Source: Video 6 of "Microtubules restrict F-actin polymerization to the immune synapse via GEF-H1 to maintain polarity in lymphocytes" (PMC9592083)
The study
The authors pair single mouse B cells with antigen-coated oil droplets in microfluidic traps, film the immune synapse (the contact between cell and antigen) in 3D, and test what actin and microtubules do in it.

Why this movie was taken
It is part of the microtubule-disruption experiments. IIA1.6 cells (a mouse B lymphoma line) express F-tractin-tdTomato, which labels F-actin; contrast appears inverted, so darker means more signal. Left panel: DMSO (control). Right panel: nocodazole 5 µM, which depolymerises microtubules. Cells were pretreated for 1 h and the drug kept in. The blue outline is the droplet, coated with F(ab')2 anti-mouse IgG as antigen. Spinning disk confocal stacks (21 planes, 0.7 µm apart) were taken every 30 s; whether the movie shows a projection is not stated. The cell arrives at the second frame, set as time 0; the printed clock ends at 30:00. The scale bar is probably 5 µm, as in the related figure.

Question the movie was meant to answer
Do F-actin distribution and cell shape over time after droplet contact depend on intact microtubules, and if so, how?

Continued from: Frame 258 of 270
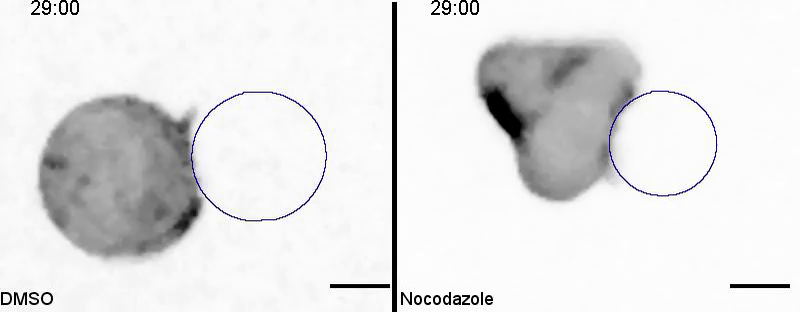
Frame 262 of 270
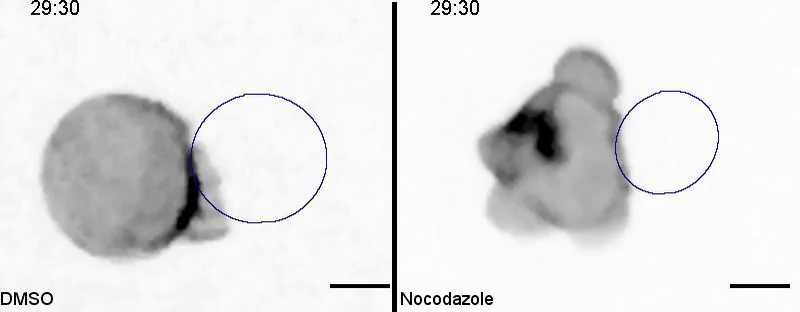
The microtubule-depleted cell inflates blebs on opposite sides at once, as expected if pressure from its contracting cortex escapes wherever membrane is weakly attached. Its body also swings about 4 µm along the droplet in the same 30 s. Its dense rear-flank bar is replaced by a hooked F-actin mass, with one arm about 4 µm long reaching inside the cell outline, so it probably lies in a fold or on cortex facing toward or away from the viewer. A pale bleb about 5.5 µm wide now caps the top, while two paler bulges project from the underside with F-actin arcs across their bases, consistent with membrane lifting off older cortex. Excess RhoA-driven myosin activity remains the likely cause. The bar could have folded or been rebuilt, and with so large a swing it may have rolled inward. Contact F-actin stays weak.

The control instead rebuilds a dense F-actin band about 6 µm long along the lower contact, behind a pale sheet overlapping the droplet; its upper protrusion is gone. The patches dotting its cortex at 29:00 have vanished, so that departure from a quiet cortex was brief, and the body stays round.

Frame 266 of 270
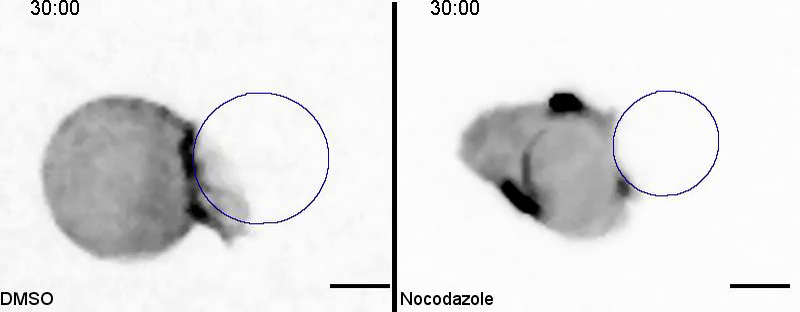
The microtubule-depleted cell ends the movie with contraction at two opposed sites that appear to cinch its body into a broad rear lobe and a rounder part beside the antigen. The hooked F-actin mass is gone; a dense cap about 3 µm wide sits near where the top bleb was, and a bar about 4 µm long lies on the lower rear. A fainter F-actin arc runs from the bar toward the cap, suggesting a partial contractile furrow, probably RhoA- and myosin-driven, though it could be old cortex beneath a large bleb. The top bleb probably retracted as its cortex rebuilt. A small focus returns at the lower contact edge, so antigen still recruits some actin.

The control splits its lower band into dense patches at the upper contact and lower edge, while its pale sheet extends farther over the droplet. Its body stays round. In this pair, intact microtubules are not needed to recruit F-actin to antigen, but their loss accompanies persistent cortical contraction and blebbing elsewhere.

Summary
A B cell meeting immobilised antigen assembles F-actin at the contact and normally keeps most of it there. Receptor-driven Arp2/3 branching (PMC10705906) and microtubule restraint of RhoA (PMC2808253) probably contribute, as known from other work; neither is measured here. Both cells arrive at 00:00, the nocodazole cell already lumpy. Both recruit F-actin by 00:30. The control clears its synapse centre by 01:30, then cycles: F-actin refills the contact (07:00, 09:00, 14:30, 16:30), moves between its edges, and feeds short-lived protrusions. Brief excursions reach adjoining cortex (19:30, 25:00, 26:30), and the body slides up to 3.4 µm in 30 s, yet the cell stays round to 30:00. Signal over the rest of it rises about 1.5-fold after 02:00, so its cortex is quiet only relative to the synapse, unless display scaling changed.

The microtubule-depleted cell instead contracts and blebs away from antigen. From about 06:00 to 14:00 its rear alternates at nearly every time point between a dense, mostly drawn-in F-actin cortex and a pale extended bleb, a round of about 1 min. Later the sites are less regular: an upper-rear cap at 18:00, an 11 µm rear band at 25:00, opposed patches at 30:00. Its body swings up to 5 µm along the droplet in 30 s (10:30, 29:30). Contact F-actin becomes sparse and intermittent but never disappears for good.

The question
Partly. In this pair, F-actin confinement and a stable round shape accompany intact microtubules, whereas initial F-actin recruitment to antigen does not require them. The zone within about 2 µm of the droplet holds 73% of the control's above-background F-tractin signal from 00:30 to 07:00 and 56% afterwards, against 30% and then 4% in the nocodazole cell. The control is higher at every time point. Frame 26 shows early recruitment in both; frames 99, 163, 223 and 266 show the later contrast.

The movie cannot establish cause: there is one cell per condition, droplet sizes differ, microtubules are not labelled, and the treated cell was misshapen on arrival (frame 9). Rolling and projection could change apparent patch positions. It does not test RhoA or myosin, but companion movies do, with one example each. With dominant-negative RhoA, a nocodazole cell stays round. With myosin inhibited, a nocodazole cell is smooth, yet its F-actin still leaves the contact for other cortex. Without nocodazole, constitutively active RhoA deforms cells. RhoA therefore probably links microtubule loss to the phenotype, with myosin II driving the blebs more than the F-actin misplacement. Cells vary: a DMSO cell overexpressing wild-type RhoA shows little synaptic F-actin. GEF-H1 is untested in these movies.

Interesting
1. The nocodazole cell's rear alternates between bleb and contracted cortex about once a minute (06:00-14:00); the control shows no such rhythm. This could be a RhoA-myosin oscillation; nocodazole also makes other B cells contract vigorously (PMC2705188). Alternation is clear, but 30 s sampling cannot exclude a faster cycle, and later relocation is irregular. Image a RhoA sensor and myosin light chain every 2-5 s, with a surface marker to track rolling, and deplete GEF-H1.

2. The control's synapse edges tend to alternate in F-actin enrichment (correlation -0.4 after removing slow drift) but are sometimes dense together (26:30). They may share a limited nucleating pool without strict competition, though sliding of the body adds some apparent alternation. Confidence is moderate for alternation, low for the mechanism. Track Arp2/3 and F-actin in 3D, then locally activate Rac at one edge.

3. F-actin arcs cross the nocodazole cell's interior (15:30, 29:30, 30:00), some bordering a round pale domain about 7.5 µm wide (19:30, 23:00, 30:00). They could be old cortex beneath blebs, a furrow pinching the cell, or cortex wrapped round the nucleus, which is roughly 9-11 µm across in a nocodazole cell in a companion movie. Arcs are clear at 30:00; their identity is uncertain. Co-image membrane, nucleus and myosin in 3D: cortex left by a bleb should lie beneath lifted membrane, whereas a furrow should carry membrane and myosin inward.

